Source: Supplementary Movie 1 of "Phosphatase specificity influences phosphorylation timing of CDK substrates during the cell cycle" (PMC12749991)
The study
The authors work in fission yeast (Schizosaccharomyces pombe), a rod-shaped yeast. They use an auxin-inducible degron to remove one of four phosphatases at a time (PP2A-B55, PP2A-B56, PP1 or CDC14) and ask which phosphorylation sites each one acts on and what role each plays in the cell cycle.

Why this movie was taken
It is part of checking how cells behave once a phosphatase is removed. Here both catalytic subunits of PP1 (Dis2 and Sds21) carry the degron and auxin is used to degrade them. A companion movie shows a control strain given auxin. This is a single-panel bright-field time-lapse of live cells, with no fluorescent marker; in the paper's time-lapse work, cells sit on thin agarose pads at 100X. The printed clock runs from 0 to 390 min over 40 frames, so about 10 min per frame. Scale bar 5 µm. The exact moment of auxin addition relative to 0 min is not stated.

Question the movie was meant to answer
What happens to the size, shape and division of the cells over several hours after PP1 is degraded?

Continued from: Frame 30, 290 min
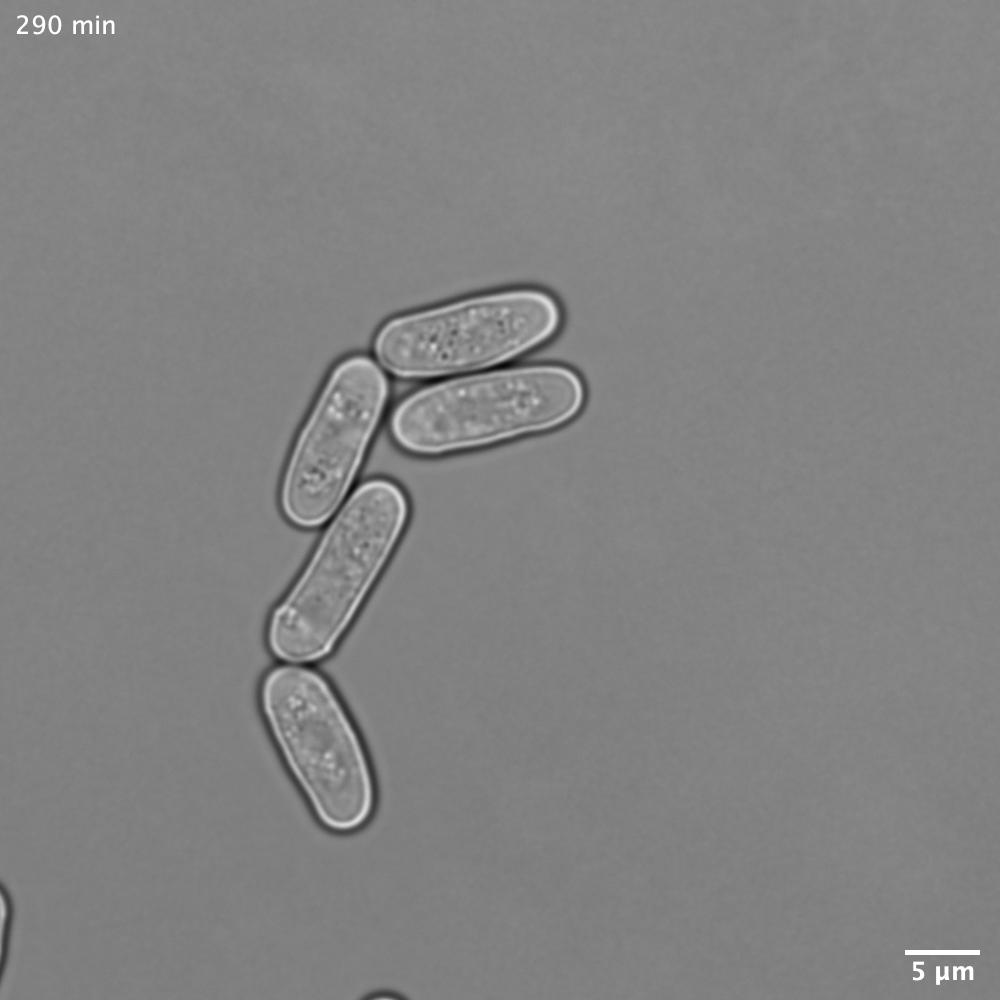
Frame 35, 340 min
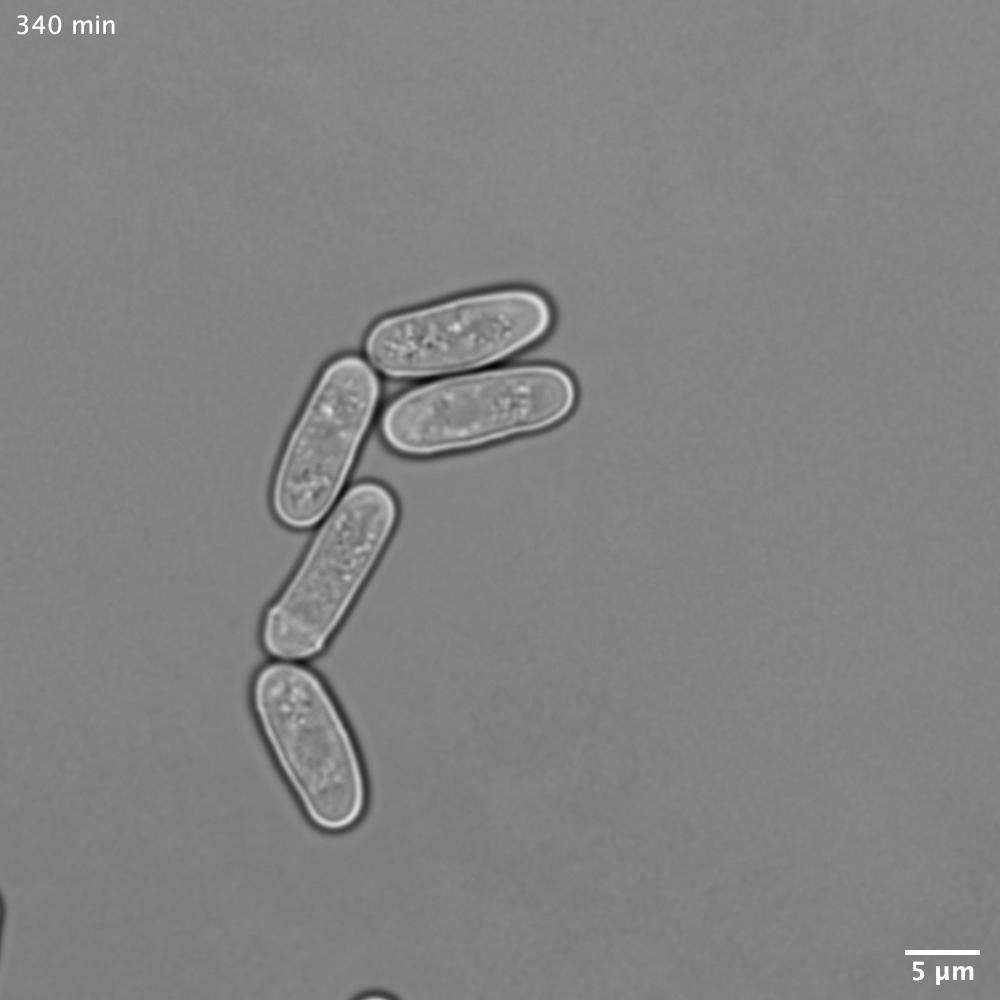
The shouldered cell abruptly loses volume, while the other four remain full. Between 310 and 330 min it shortens by about 0.4 µm and narrows by about 0.2 µm, losing roughly an eighth of its estimated volume, and its end-to-end neighbour is drawn slightly closer. Focus is an unlikely cause, because adjacent cells do not shrink with it. Water must have left the cell, probably through a brief leak of solutes or another loss of turgor, so the wall was still under elastic stretch before this. The outline stays intact and the cell does not burst or empty. The lowest cell continues to widen slowly, and no cell builds a mid-cell septum.

Granules leave the shouldered cell's short end by 320 min, and the line crossing there becomes clear as the cell shrinks. An old scar rim remains likeliest, since the line sits on pre-existing shoulders. A misplaced septum, or a membrane change linked to the volume loss, cannot be excluded without a stain, but no cleavage follows.

A single smooth, rounded area returns near the middle of the second-uppermost cell at 340 min, and the lowest cell shows a similar area at 300 and again at 340 min. If these are nuclei, both cells have probably not separated daughter nuclei.

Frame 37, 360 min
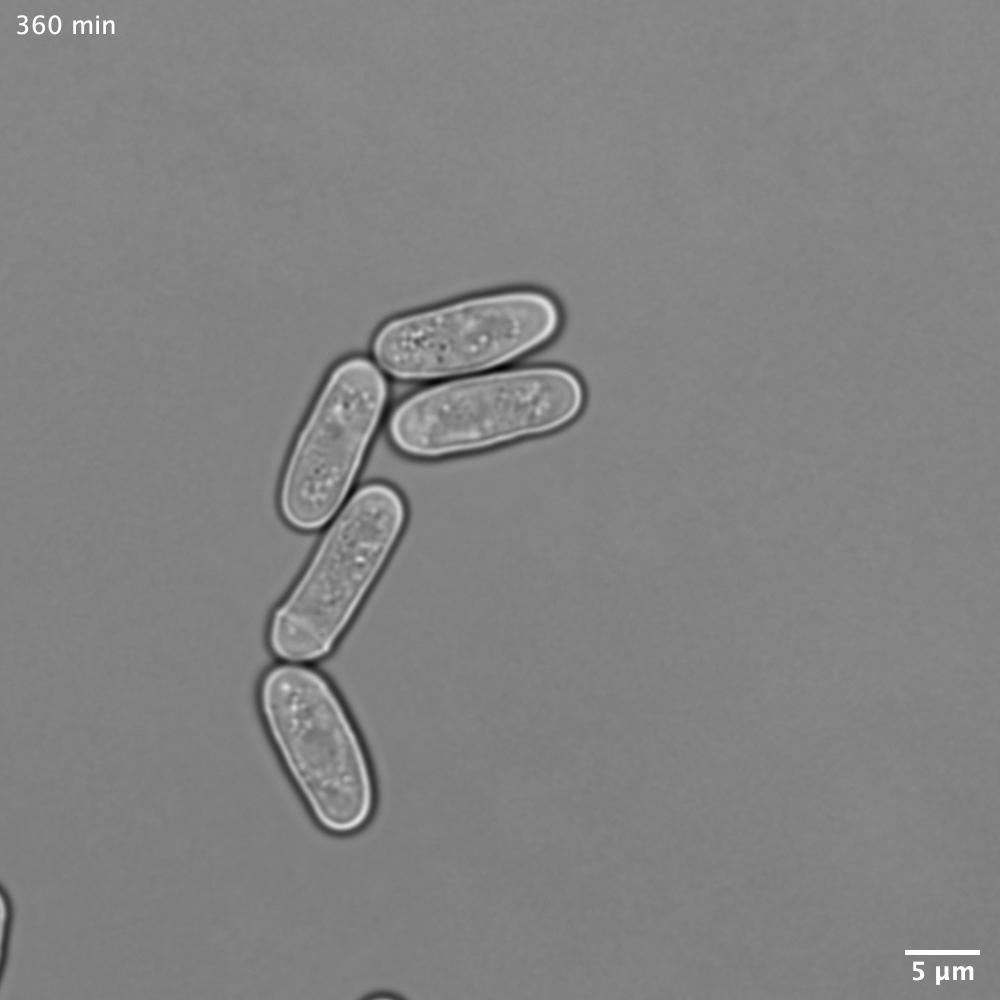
The shouldered cell begins to refill after its sudden shrinkage, while division remains blocked in all five. From 340 to 360 min it lengthens by almost 0.1 µm and widens slightly, so its membrane has probably resealed or regained solutes and turgor is returning. A cell that had simply lysed would not be expected to recover. The other four keep nearly constant size, with slight widening only in the lowest.

The cell beside the upper pair now gives a clear view of what is probably one central nucleus. At 350 min its granules form two groups on either side of a smooth, rounded middle, and the two groups remain at 360 min. The lowest cell again shows a similar area at both times. Organelles are probably excluded from the space each nucleus occupies, so completed nuclear division looks unlikely in these two cells. Whether they stopped in interphase or mitosis still needs a nuclear or spindle marker.

In the shouldered cell, the line near the short end is distinct at 360 min but has not moved, and the wall there has not pinched in. Since focus alters its contrast, this is not good evidence of new septum building, and an old scar rim remains likeliest. A small dark granule lies beyond the line at 350 min, but whether it crossed from the cell body cannot be seen.

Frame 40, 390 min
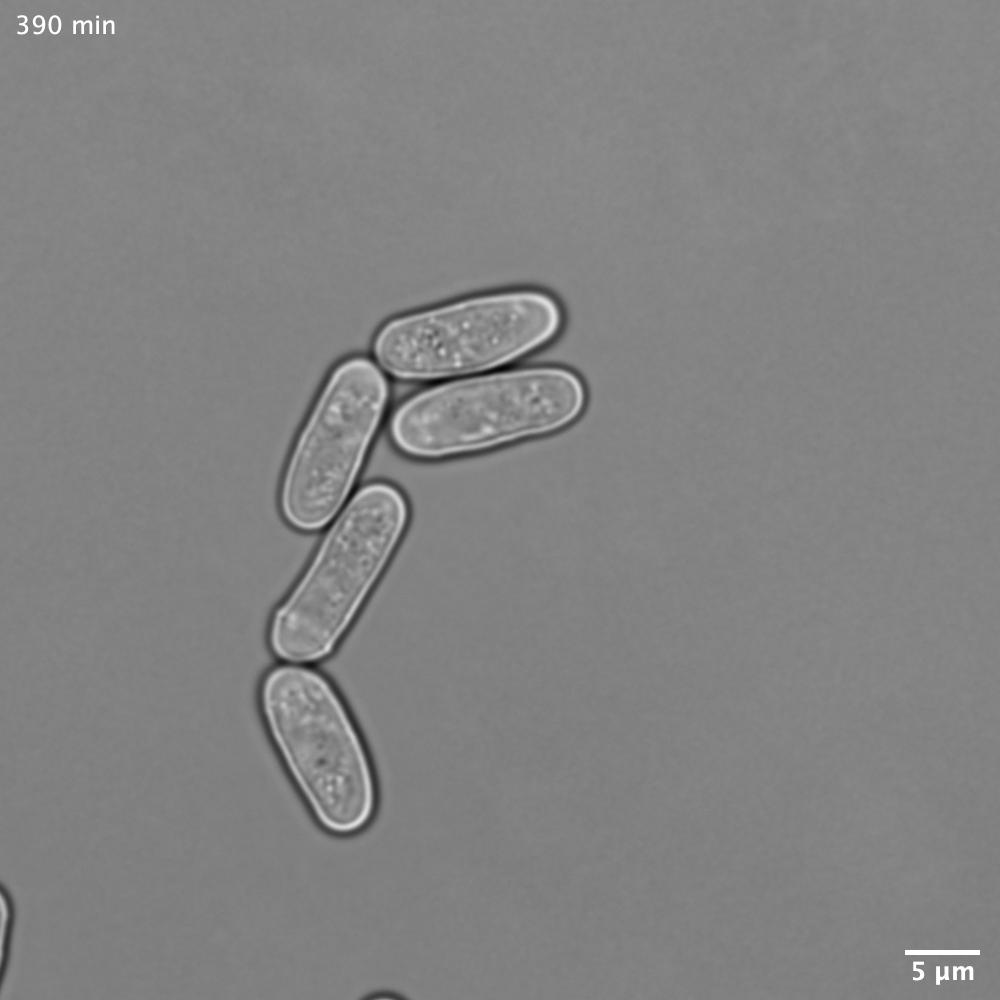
The cells end the movie undivided, slightly longer and distinctly stouter. The rods now measure about 11.7-13.4 µm by 4.1-4.6 µm, against 10.9-12.9 by 3.7-3.95 µm at the start. They have gained only 0.4-0.8 µm in length in 6.5 hours, but 0.3-0.7 µm in width, so estimated volume has risen by about 20-40%. All five exceed roughly 135 µm³, at or above the size at which control cells septate, so small size alone no longer explains the missing division. PP1 loss has probably blocked division and depolarized growth together. The control strain divides repeatedly on auxin, which argues against auxin itself as the cause.

Between 360 and 390 min the shouldered cell keeps refilling, recovering about half of the volume it lost, which suggests that its membrane and wall can still hold turgor. The line near its short end is less distinct by 390 min without any cleavage, fitting an old scar rim better than a maturing septum.

Granules still rearrange, and by 390 min they obscure the smooth middles of the lowest cell and the cell beside the upper pair. Granules above or below a nucleus could hide it, so only a nuclear marker can settle the stage.

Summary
Fission yeast are walled rods that normally extend at their tips until rising CDK activity drives mitosis. Phosphatases then reverse CDK phosphorylation, and a septum divides the cell. PP1 is one of these phosphatases.

With PP1 targeted for degradation, all five complete cells stay undivided from 0 to 390 min, long enough for control cells to divide about three times. Each lengthens by only about 0.4-0.8 µm, from 10.9-12.9 to 11.7-13.4 µm, an early rate near a twentieth of the control's. Yet all five also widen, from 3.7-3.95 to 4.1-4.6 µm, whereas a control cell keeps its width constant as it elongates. Estimated volume rises by about 20-40%, mostly in the first 200 min, and the widening cells push apart. So tip growth nearly stops, while slower expansion spreads over the cell surface.

No cell bursts, branches or builds a mid-cell septum. The shouldered cell suddenly loses about an eighth of its volume between 310 and 330 min, then recovers about half of that. Granules keep rearranging, so the cytoplasm probably stays fluid.

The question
After PP1 targeting, the cells become short, undivided, slightly stouter rods: about 3-7% longer and 9-17% wider in 6.5 hours. The 0, 140 and 390 min frames show this best. This is not a simple division block, which would give long cells, nor a complete growth halt.

The movie answers clearly what happened to these cells. The auxin-treated control grows and divides repeatedly, so auxin itself is not the cause and PP1 loss is the likely one, although five cells from one field are few and the auxin timing is unknown. Bright-field cannot tell interphase from blocked mitosis.

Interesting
First, expansion loses its tip bias. From other work, inhibiting Orb6 also stops elongation and widens cells [PMC6367570], and losing Tea4 in cells already weak in Cdc42 activation gives isotropic-like growth [PMC6080602]. PP1 may be needed to focus growth on the tips. I am confident of the widening, because wall edges and cell spacing both show it, but less sure of the cause; the side wall might simply yield to turgor. Imaging active Cdc42, actin and wall synthases would test this.

Second, the rods reach volumes at or above those of control cells at septation without dividing. Small size is therefore not enough to explain the block, and arrest in mitosis must be considered alongside arrest in interphase. Nuclear and spindle markers would separate them.

Third, the sudden shrinkage of one cell followed by partial recovery suggests a brief loss of solutes and turgor. I am confident of the shrinkage, but it is one cell. A membrane-permeability dye in more cells would show whether PP1 loss weakens the wall or membrane.

Fourth, granule texture strengthens in all but the shouldered cell by about 190 min, and in that cell later, while it stays weak in the control. In other work, cells whose tip growth is halted keep making mass and become denser [PMC8221806], so crowding is possible, but focus could contribute and my confidence is low. Density imaging and lipid and vacuole dyes would tell.

